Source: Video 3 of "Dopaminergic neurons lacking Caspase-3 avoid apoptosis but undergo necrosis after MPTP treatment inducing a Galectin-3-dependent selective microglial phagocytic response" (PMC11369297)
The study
The authors ask how dopaminergic neurons die when caspases are blocked during exposure to a Parkinson's-type toxin (MPTP in mice, MPP+ in culture), how microglia respond, and what part the protein galectin-3 plays.

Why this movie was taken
It is part of the live-cell co-culture assay. Rat dopaminergic N27 cells were treated for 24 h with MPP+, or MPP+ plus the pan-caspase inhibitor zVAD-fmk, stained with CFSE and added to mouse BV2 microglial cells. The BV2 cells were wild-type, galectin-3 knockout, or knockout given recombinant galectin-3; which combination is filmed here is not stated. Green is CFSE (marks N27 cells and material from them; BV2 nuclei are CFSE-negative), red is MitoTracker (used to define the cytoplasm), blue is Hoechst (nuclei). Single panel, 40X objective, Operetta CLS system, 37 °C. Cultures were tracked for up to 6 h; this is a shorter excerpt of 11 frames. Frame interval not stated; no clock or scale bar in the frames.

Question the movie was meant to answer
How do the BV2 cells and the CFSE-labelled N27 cell behave towards each other over time, and what happens to the CFSE-labelled material?

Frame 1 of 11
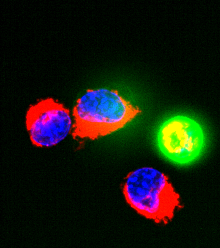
Microglia clear stressed and dying neurons by sensing surface cues such as exposed phosphatidylserine, extending processes, and then engulfing the target whole or nibbling pieces from it. Here three BV2 microglia share the field with at least one N27 dopaminergic cell that has had 24 h of MPP+, a complex I inhibitor, with or without caspase block. In other work, galectin-3, a sugar-binding lectin released by microglia, acts as an opsonin (PMC5458330) and a TLR4 ligand (PMC9300700), so it could shape both uptake and attack. CFSE binds N27 proteins covalently, which makes any transferred material traceable.

At the start, the in-focus N27 cell is separate and untouched. It is rounded, with clumped MitoTracker signal, as expected of a detached or stressed cell, but its bright, smooth-edged CFSE suggests that its membrane still holds protein in. Its Hoechst signal is only a small, faint crescent pushed to one side, so its nucleus is either mostly out of focus or already shrunken. The BV2 cells have intact nuclei, with the bright chromocentres typical of mouse cells clearest in the cell below the N27 cell. The middle BV2 cell tapers toward the N27 cell, possibly a leading edge, though one frame cannot show movement. A broad CFSE haze is centred over the middle cell and spreads beyond its border. It is probably a second N27 cell or large fragment out of focus above or beside it, so it is not evidence of uptake.

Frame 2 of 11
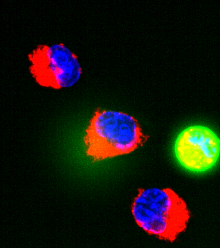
The BV2 microglia are motile but are not yet closing on the neuron. The leftmost microglial cell has left its neighbour's side and now lies more than one nuclear length away, still as compact and round as before. If it is the same cell, it crawled away from the N27 cell, so this was not chemotaxis toward the dying neuron. The other two BV2 cells and the N27 cell moved in roughly the same direction, so much of that displacement is probably field drift, and the gaps to the N27 cell have not narrowed. The middle cell's taper has also blunted to a ragged tip, so it did not act as a productive leading edge here.

The diffuse CFSE has moved to the opposite side of the middle cell, and the tint over its nucleus has fallen by about half without clearing. A haze that slides across the cell while spilling past its border supports out-of-focus N27 material above the cell or loosely attached to it, not uptake.

The N27 cell keeps a sharp, CFSE-filled outline, so its membrane still seems to hold protein. Its MitoTracker signal is more widespread, and its Hoechst now forms a bright, condensed crescent at one side. The cell probably rotated or shifted in focus, and the small, dense nucleus suggests that it is already dying.

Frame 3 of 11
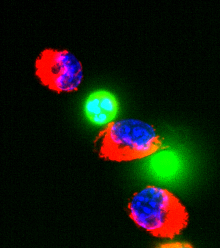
Dying neuronal material has now come up against the microglia, most likely because loose N27 cells drifted or settled there. The middle BV2 cell moved only about a third of a nuclear length and its neighbours less. One CFSE-filled body abuts the middle BV2 cell. Its Hoechst signal forms several dense, rounded clumps and its MitoTracker signal is nearly absent in this plane, so this neuron is in late, apoptosis-like death, perhaps with failing mitochondria. Its sharp CFSE rim shows that it still retains protein. Such fragmentation usually depends on caspases, which hints at MPP+ without effective zVAD but does not prove it.

This body is clearly smaller than the earlier in-focus N27 cell, which has left its place. A second, out-of-focus CFSE body now lies between the middle and lower BV2 cells. Two N27 bodies were also likely in the last frame, one sharp and one as haze over the middle cell. The simplest reading is that they exchanged focus: the hazy one settled beside the middle cell and the sharp one floated up. Their identities were not tracked. A third object carrying both CFSE and MitoTracker lies at the field's edge.

The middle BV2 cell has flattened and bears fine processes near the second body, possibly probing it. Neither body is enclosed, and the CFSE tint at the BV2 edge fits overlapping blur, so uptake is not shown.

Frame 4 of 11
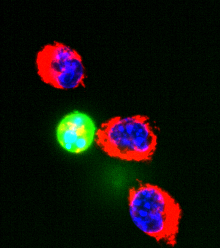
The middle microglial cell keeps the dying neuron at its border without taking it in. The N27 body now sits against the BV2 cell's side rather than its upper corner, and the BV2 cell narrows to a blunt tip facing it. No phagocytic cup wraps the body, so this could be early tethering or just a loose cell rolling along the microglial surface.

The N27 body still holds several rounded, condensed chromatin clumps inside a sharp CFSE outline, which supports apoptosis-like death with protein retained. It now shows patches of MitoTracker and looks slightly larger. If it is the same body, it has probably turned or shifted in focus, so the near absence of MitoTracker in the last frame was at least partly a matter of view. Retained dye alone would not prove that its mitochondria still work.

The second CFSE body has faded to a diffuse haze, probably by floating out of focus. The CFSE tint on the nearby BV2 edge went with it, confirming blur rather than uptake. The lower BV2 cell extends a thin process near the haze, perhaps probing.

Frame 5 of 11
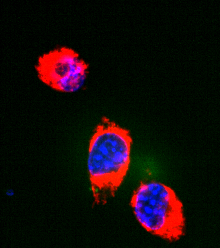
The dying neuron has left its contact with the middle microglial cell within one frame interval, and the tether suggested earlier did not hold. A broad, smooth CFSE haze now covers the middle BV2 cell, tinting its nucleus two to three times more than before, and spreads well beyond its margins. Swallowing the neuron whole is unlikely, because ingested CFSE should form a bright body confined within the cell and no such body is seen. The N27 body more probably detached and floated out of focus above the cell, although bursting and releasing labelled protein could also leave a haze. A second, smaller CFSE haze lies between the middle and lower BV2 cells.

The middle BV2 cell has moved toward the vacated space and changed from compact to elongated, with ragged processes at both ends. Two tiny CFSE spots lie at its lower tip, one at the margin and one among the processes. These are the first discrete neuronal remnants on a microglial cell, perhaps nibbled or picked up, but surface attachment fits equally well. A small Hoechst-positive speck with barely any CFSE has appeared far to the side, possibly loose chromatin debris of unknown origin.

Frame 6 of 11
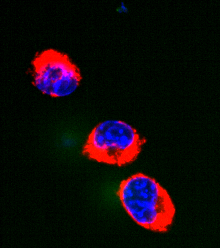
The microglia are still not engulfing the neuron; the middle BV2 cell has pulled in its ragged processes and become broad and compact. The two tiny CFSE spots at its lower tip are gone, with no matching CFSE inside, so they were more likely loosely attached than taken up, although quenching, degradation or a shift out of the focal plane could also hide them.

A CFSE haze beside this cell now contains a dim Hoechst patch. That fits an out-of-focus N27 body still carrying DNA, and favours floating away over bursting for the neuron lost earlier. A second haze flanks the lower BV2 cell without entering it. Far from the microglia, a small Hoechst cluster carries a CFSE speck, so at least some loose chromatin probably comes from N27 cells.

The middle and lower BV2 nuclei are indented beside MitoTracker-poor pockets. These lack CFSE, so they are probably centrosome-Golgi regions or vacuoles rather than phagosomes filled with labelled neuron.

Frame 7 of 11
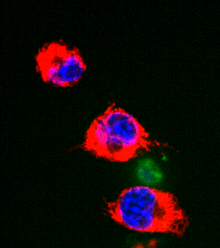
A neuronal body is again within reach of the microglia, now in the gap between the middle and lower BV2 cells, and neither has enclosed it. Both earlier hazes have gone from beside these cells, so it is probably one of those floating bodies settling back toward focus, which further weakens the bursting explanation. It holds dim Hoechst within uneven CFSE and shows no MitoTracker, but its blur prevents judging its chromatin or membrane.

The middle BV2 cell has regrown thin processes in several directions. One runs past the body, near a small CFSE fragment that it may be probing; the spread of directions argues for general surveying rather than aimed pursuit. The lower cell has also become ragged at both ends, not specifically toward the body.

The middle cell's MitoTracker-poor pocket is now rounder and partly Hoechst-positive. Without CFSE, a nuclear lobe or vacuole overlapping the nucleus is likelier than ingested neuron, though a phagosome with lost or quenched CFSE remains possible.

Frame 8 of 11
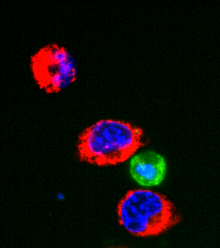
The neuron has settled back into focus between the two microglia and lies close against the middle BV2 cell's flank, still outside it and nearly reaching the lower cell too. Its rounded, smooth outline filled with CFSE shows a body that still retains protein, so bursting is now unlikely if this is the hazy body from the last frame. Its CFSE is dimmer and grainier than in the clumped-chromatin body of the earlier contact, so it may have lost labelled protein or be a different cell. Its Hoechst signal forms one compact mass with almost no MitoTracker. This resembles pyknosis without the several clumps of the earlier body, and cannot reveal whether caspases were blocked.

The middle BV2 cell has withdrawn its processes, and a tiny CFSE spot now overlaps MitoTracker at its edge on the side where a process ran near the fragment. The process may have reeled that fragment in, the best candidate yet for nibbling, but a surface-bound speck would look the same.

That cell's round pocket has flattened into a shallow zone beside a smooth nucleus, which favours a changing nuclear fold or organelle region over a phagosome.

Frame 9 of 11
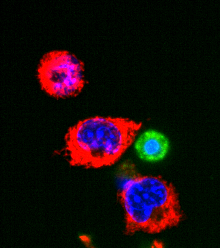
The middle microglial cell keeps the neuron at its border, still outside. The N27 body has moved along that flank, away from the lower BV2 cell, and the BV2 cell now has a pointed process beside it. This could be the first arm of a cup, but it covers only one corner, a thin dark gap remains, and a loose neuron rolling along the surface would look similar.

The N27 body keeps its CFSE-filled outline around one round, condensed nucleus, with almost no MitoTracker. This fits shrunken, pyknotic death with protein retained, though rotation could also explain the rounder nucleus.

The bright CFSE spot at the middle cell's edge is gone. A much fainter spot, barely above background, lies among the mitochondria at a similar position relative to the nucleus. It could be the same speck out of focus or losing dye, so nibbling is neither supported nor excluded.

The lower BV2 cell now has a blurred Hoechst patch overlapping the end of its nucleus, beside a small body with CFSE granules and weak MitoTracker that was not visible before. This is probably a neuronal fragment, perhaps being captured, but overlap from another focal plane is equally possible.

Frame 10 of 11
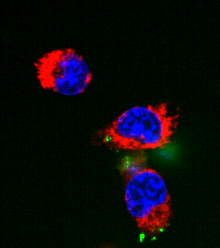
The middle microglial cell has crawled toward the neuron, and both it and the lower BV2 cell now carry small CFSE-labelled fragments, while neither contains a whole N27 body. The move, about one nuclear length, is real migration, because its neighbours barely shifted. It ends in ragged protrusions ahead and a tapered tail, and the N27 body beside it is now a blurred CFSE and Hoechst haze, probably pushed or floated out of focus rather than eaten.

A cluster of CFSE granules lies among MitoTracker signal in that tail, making it a stronger nibbling candidate than the earlier single spots. A few fainter granules lie between the tail and a debris patch in the gap between the two microglia, so that patch is a possible source. Surface attachment remains possible. Brighter fragments at the lower cell's far end lie mostly at or beyond its margin, which fits tethered debris. MitoTracker overlying all three nuclei fell together, so a focal shift may have revealed some spots.

The debris patch now spans the gap between these cells, with bright CFSE granules, a small blurred Hoechst mass and weak MitoTracker. It still sits at the same end of the lower cell's nucleus. It is probably neuronal debris held there, or part of an out-of-focus microglial cell carrying such debris.

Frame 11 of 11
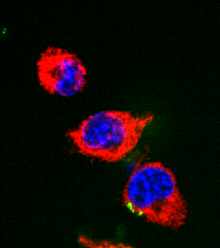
The middle microglial cell has reversed course and crawled away from the neuron, so its last advance was probably wandering rather than pursuit. Its nucleus shifted well toward its former tail while its neighbours' nuclei barely moved, leaving a trailing process facing the now faint N27 haze, which no longer shows Hoechst. The CFSE granules in that tail are gone with none visible deeper inside, which weakens them as evidence of nibbling; shedding, quenching or focus could explain the loss.

The lower BV2 cell still carries bright CFSE fragments, now along its flank beside the nucleus and partly overlapping MitoTracker. If they are the same fragments, the cell has kept them while swinging its mitochondria-rich end around, making this a good candidate for captured neuronal material. Their position at the margin still cannot separate uptake from surface tethering. The debris patch between the cells is a second candidate. It has dimmed, but its CFSE granules and Hoechst remain at the same end of the lower nucleus for a third frame, beside a thin process, which suggests attachment to that cell rather than free drift.

Overall, the microglia repeatedly touch and release N27 bodies, with possible capture of fragments but no demonstrated whole-cell engulfment.

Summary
Microglia clear dying neurons by sensing surface signals, tethering the target, then engulfing it or nibbling fragments. No clock or frame interval is given, so times are frame numbers.

In frame 1, a rounded, CFSE-rich N27 cell sat apart from three BV2 microglia, and a haze over the middle one was probably a second N27 body. In frames 3–4, a smaller N27 body with clumped chromatin touched the middle BV2 cell, without a phagocytic cup, and contact was lost by frame 5, when a broad haze covered that cell. In frame 6, only out-of-focus neuronal haze remained nearby. A dimmer body with one condensed nucleus, possibly another N27 cell, settled close against the same microglial cell in frames 8–9. In frame 10 that microglial cell advanced toward it, but in frame 11 it retreated.

Small CFSE specks appeared and disappeared at the middle cell's edge. Bright fragments were on the lower BV2 cell in frames 10–11, and a small body with CFSE granules and Hoechst stayed at one end of its nucleus in frames 9–11. The microglia therefore touched and released neurons. Loose N27 bodies probably drifted, so not every encounter was microglial pursuit.

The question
The movie answers the question partly. BV2 cells and N27 bodies met briefly and repeatedly, in contact in frames 3–4 and at or near contact in frames 8–9, and no N27 body was seen enclosed. The neurons that vanished probably floated out of focus, since hazes carrying Hoechst followed (frames 6 and 10) and no large CFSE body appeared inside a microglial cell.

Some labelled material stayed near microglia as fragments: CFSE granules in the middle cell's tail in frame 10, gone by frame 11, brighter ones along the lower cell in frames 10–11, and the patch at that cell's upper end in frames 9–11. In the study's Supplementary Video 4, a bright N27 body beside a BV2 cell gives way to a similar granular CFSE and Hoechst cluster that stays with the cell, so the patch here could be an N27 remnant at that stage, but its origin was not seen. These suggest nibbling or debris capture, but a single plane cannot separate internal from surface-bound material. The unstated treatment and genotype prevent conclusions about caspases or galectin-3.

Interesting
1. N27 chromatin formed several clumps in frame 4 but one compact mass in frame 9, in a body with dimmer CFSE. Neurons in one culture may die by different routes or be at different stages. I am moderately sure of the difference, but not that it is one cell or different cells. Tracking single neurons with caspase-3/7 and membrane-integrity dyes in z-stacks would test this.

2. The lower BV2 cell kept a MitoTracker-poor pocket in its nuclear indentation (frames 6, 9 and 11), even as its shape changed. The upper BV2 cell, which no N27 body was seen to touch, had a similar pocket in several frames, so a centrosome-Golgi region is likelier than a phagosome that lost CFSE. The pockets are clear; their identity is a guess. Golgi, pericentrin and lysosome markers would identify them.

3. The lower cell retained fragments while the middle cell lost its specks. Cells may differ in binding or digestion, but confidence is low, because focus or chance encounters could explain it. A pH-sensitive neuronal label, surface quenching of CFSE and tracking of many cells would distinguish these.

